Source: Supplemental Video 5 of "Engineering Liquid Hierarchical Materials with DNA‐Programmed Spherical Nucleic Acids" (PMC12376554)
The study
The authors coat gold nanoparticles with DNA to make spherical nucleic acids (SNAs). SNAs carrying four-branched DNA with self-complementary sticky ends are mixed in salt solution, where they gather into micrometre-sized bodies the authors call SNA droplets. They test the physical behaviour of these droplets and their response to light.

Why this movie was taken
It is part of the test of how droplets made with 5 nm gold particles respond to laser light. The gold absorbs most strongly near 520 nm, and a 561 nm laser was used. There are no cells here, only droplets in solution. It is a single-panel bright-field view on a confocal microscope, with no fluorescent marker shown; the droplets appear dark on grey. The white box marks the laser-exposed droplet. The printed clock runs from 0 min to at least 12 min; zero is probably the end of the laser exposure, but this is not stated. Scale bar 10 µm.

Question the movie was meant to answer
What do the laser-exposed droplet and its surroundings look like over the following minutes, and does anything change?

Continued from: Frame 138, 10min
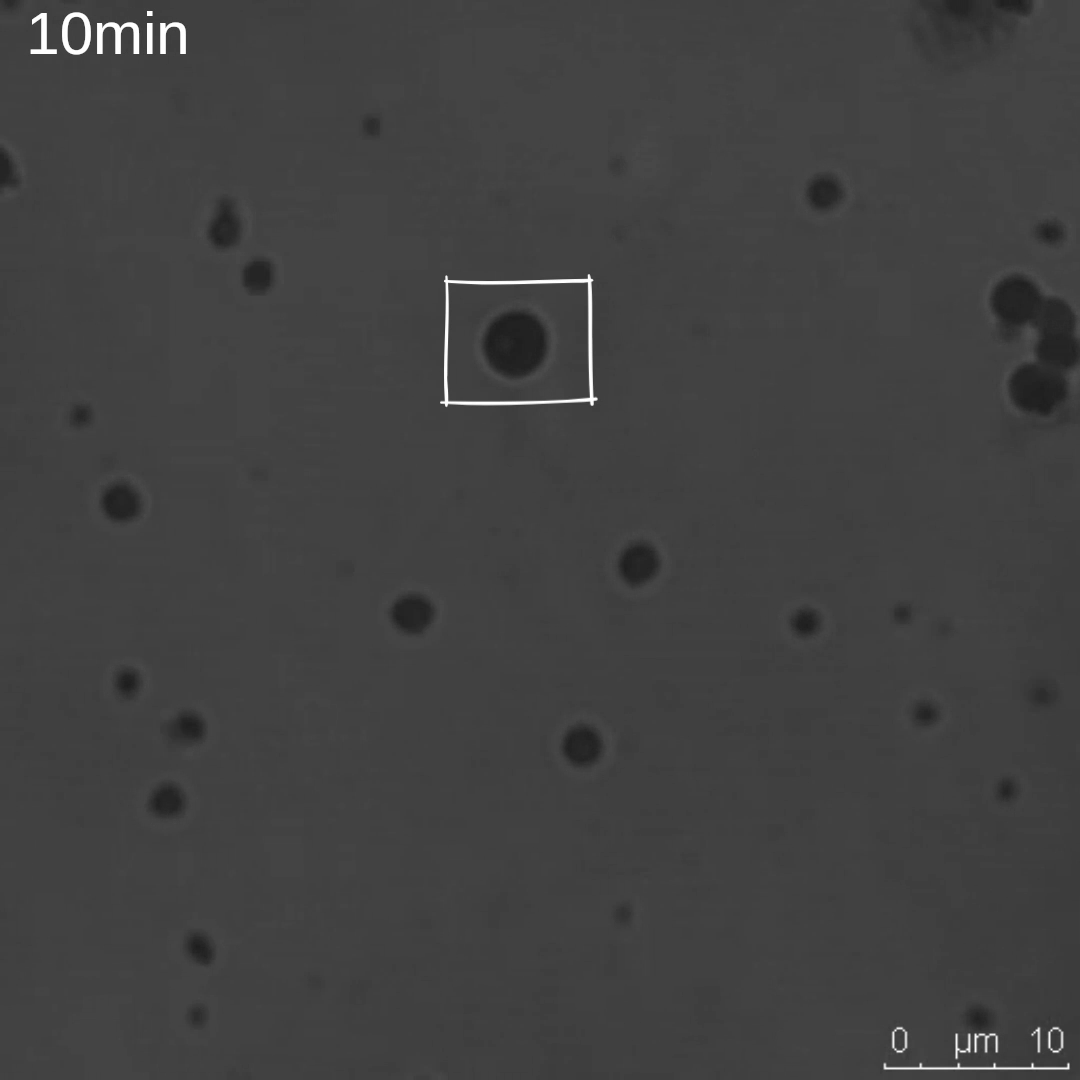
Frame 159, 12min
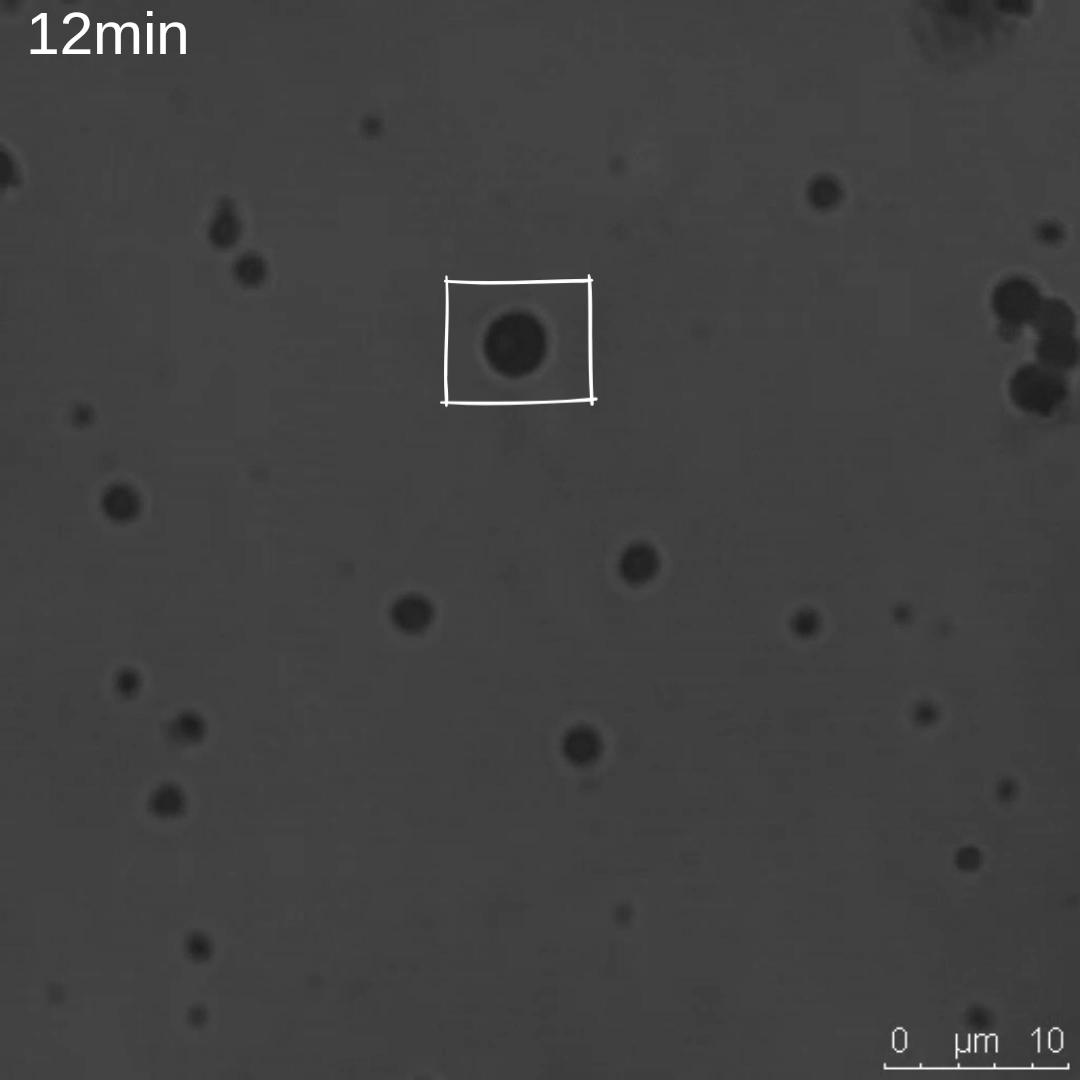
The exposed droplet's sticky-end network has survived the whole 12 minutes, still round and about 3.5 µm across, and only a faint trace of its spot remains. Neighbouring droplets now look slightly blurrier, so a small focus drift may help to hide this last trace, but most of the closing came earlier, while they were sharp. No droplet forms beside it.

The surrounding droplets still move, nearly all in one step while the clock reads 11 min. The recent arrival near the teardrop shifts about 0.5 µm toward it, leaving a narrow gap, so it is not firmly anchored to the glass. Brownian motion is enough to explain the approach, and without contact sticky ends cannot yet bridge them. A sharp droplet of about 1.5 µm appears 37 µm from the laser site as a blurred body vanishes 10 µm away; they may be one drifting droplet.

The distant droplet that had elongated looks rounder again, and the brighter body seen against it in the fluorescence movie is gone. Its visitor probably left, or had only overlapped it, because rapid fusion would be surprising while the cluster and teardrop still have not relaxed.

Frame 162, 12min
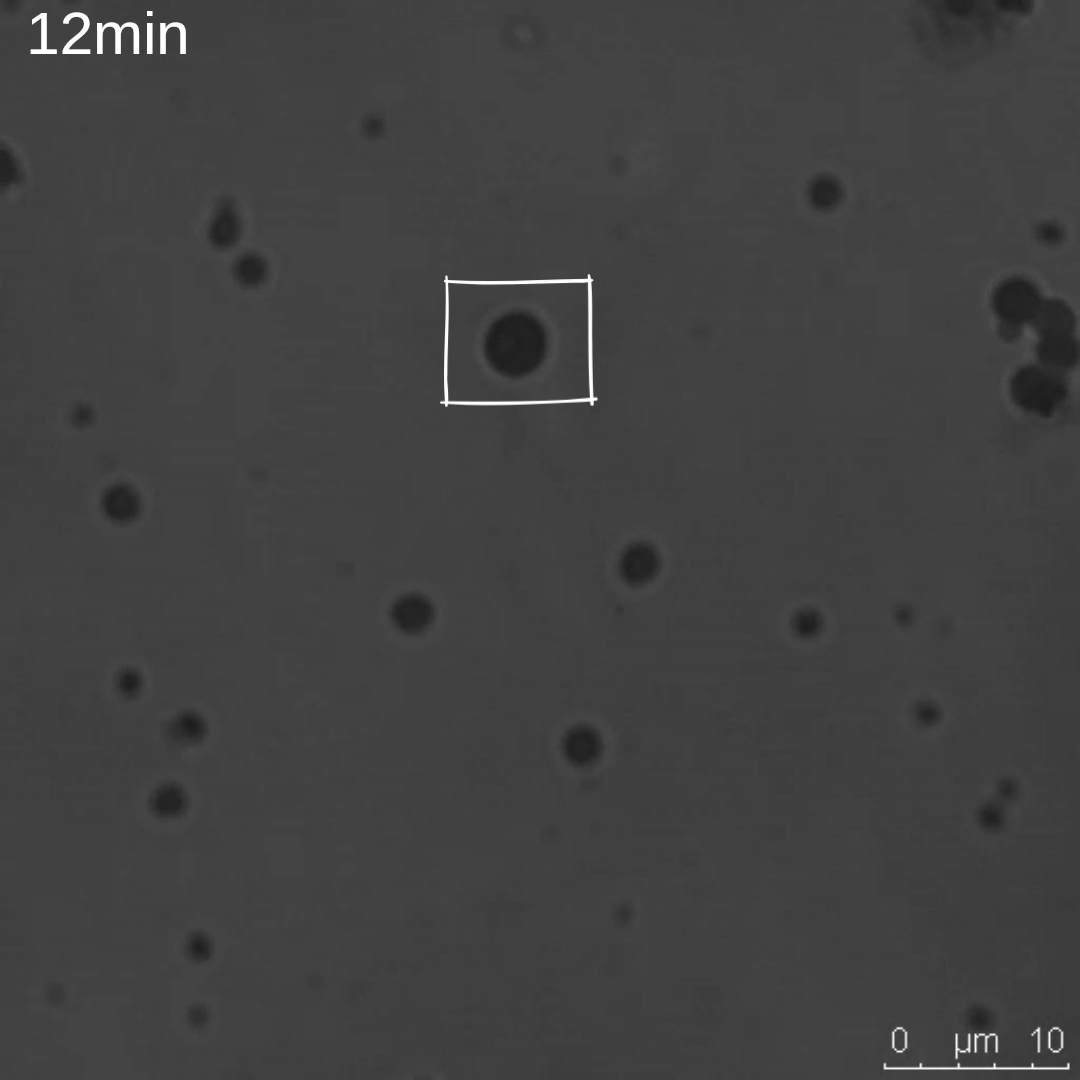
The recent arrival about 37 µm from the laser site is still loose. It moves roughly 2.5 µm and now lies against, or almost against, a smaller droplet that stays where it was. Brownian motion can carry a body of about 1.5 µm this far in well under a minute, so no attraction is needed. If they touch, exposed sticky ends could begin pairing across the contact, but both outlines remain separate. The mover is now blurrier, and dimmer in the companion fluorescence movie, so it has changed height and may have settled toward the glass. Its mobility supports the view that it drifted in rather than grew there.

A faint ring appears about 17 µm from the exposed droplet, probably another droplet out of focus, and a tiny dark speck appears at a similar distance, too small to identify.

The exposed droplet keeps its size and round edge, with its spot almost erased and nothing new beside it. The cluster and teardrop end the movie unfused. Over these minutes the network can rearrange over about a micrometre inside one droplet, yet whole droplets barely change shape.

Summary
Spherical nucleic acids pair through the sticky ends of their four-branched DNA, while salt screens their charge. Many weak links should make a cohesive network that can still flow. In this movie the laser-exposed droplet stays round and about 3.5 µm across from 0 to 12 min; it looks about 4% narrower at the end, but unexposed neighbours narrow at least as much, so this is not a laser effect. Its paler, laser-marked spot, about 1 µm wide, closes steadily: about three quarters of its contrast is left at 4 min, a little over half at 6 min, about a third at 10 min and a faint trace at 12 min. A companion fluorescence movie of the same field shows a bleached spot at the same place recovering over the same minutes, so the network slowly exchanges material internally.

Around it, droplets keep entering the imaged plane: several by 4 min, one of about 2.2 µm by 6 min, and another near the teardrop by 10 min. Faint rings preceded some arrivals and some newcomers moved afterward, so most probably settled or drifted in already assembled. The teardrop and the large clustered droplets never merge, so their shapes relax slowly or are held by the glass.

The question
The exposed droplet neither dissolves, splits nor visibly grows, but it does change: its spot refills, as the 0, 4, 6, 10 and 12 min frames show. This is the bright-field view of recovery after photobleaching, and it indicates a slow liquid rather than a rigid solid. Its surroundings also change: many more droplets are in view at 6–12 min than at 0 min. Apart from one small body about 7 µm away at 5 min, gone by 6 min, clear newcomers lie more than about 10 µm and up to about 44 µm away, so they do not point to the exposed droplet as their source. Without pre-laser frames or an unexposed field, the movie cannot show whether the laser influenced the arrivals, and updates about once a minute leave re-assembly of released particles possible.

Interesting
1. The spot is pale in bright field as well as dark in fluorescence. Dye loss alone should hardly lighten bright field, so laser heating probably thinned the gold network, which then flowed back. I am fairly confident that the spot refills, because most of it closes while neighbouring droplets stay sharp, but less sure that gold was displaced. In a companion movie, a larger bleached spot in an all-DNA droplet closes within about 2 min, so gold cores may slow exchange. Pre-laser frames, an absorption map and varied laser dose would test this.

2. Material moves inside a droplet within minutes, yet touching droplets stay separate and the teardrop keeps its neck for 12 min. In other DNA droplets, longer sticky ends slow fusion far more than they slow internal mobility (PMC10044877), so the two need not go together; pinning to glass is the alternative. I am confident that they do not fuse here, but not of the cause. Warming, weaker sticky ends and passivated glass would separate these explanations, as would bringing two droplets together with optical tweezers.

3. From about 8 min the cluster's lower droplet has a bumpier edge, and a small body beside its upper droplet, faintly present from 0 min, becomes sharper. Small droplets may be docked through sticky ends without being absorbed, but a slow focus change over droplets at different heights explains the sharpening more simply. Confidence in docking is low. Two-colour droplets imaged in three dimensions, with non-pairing ends as a control, would show whether they bind and mix.

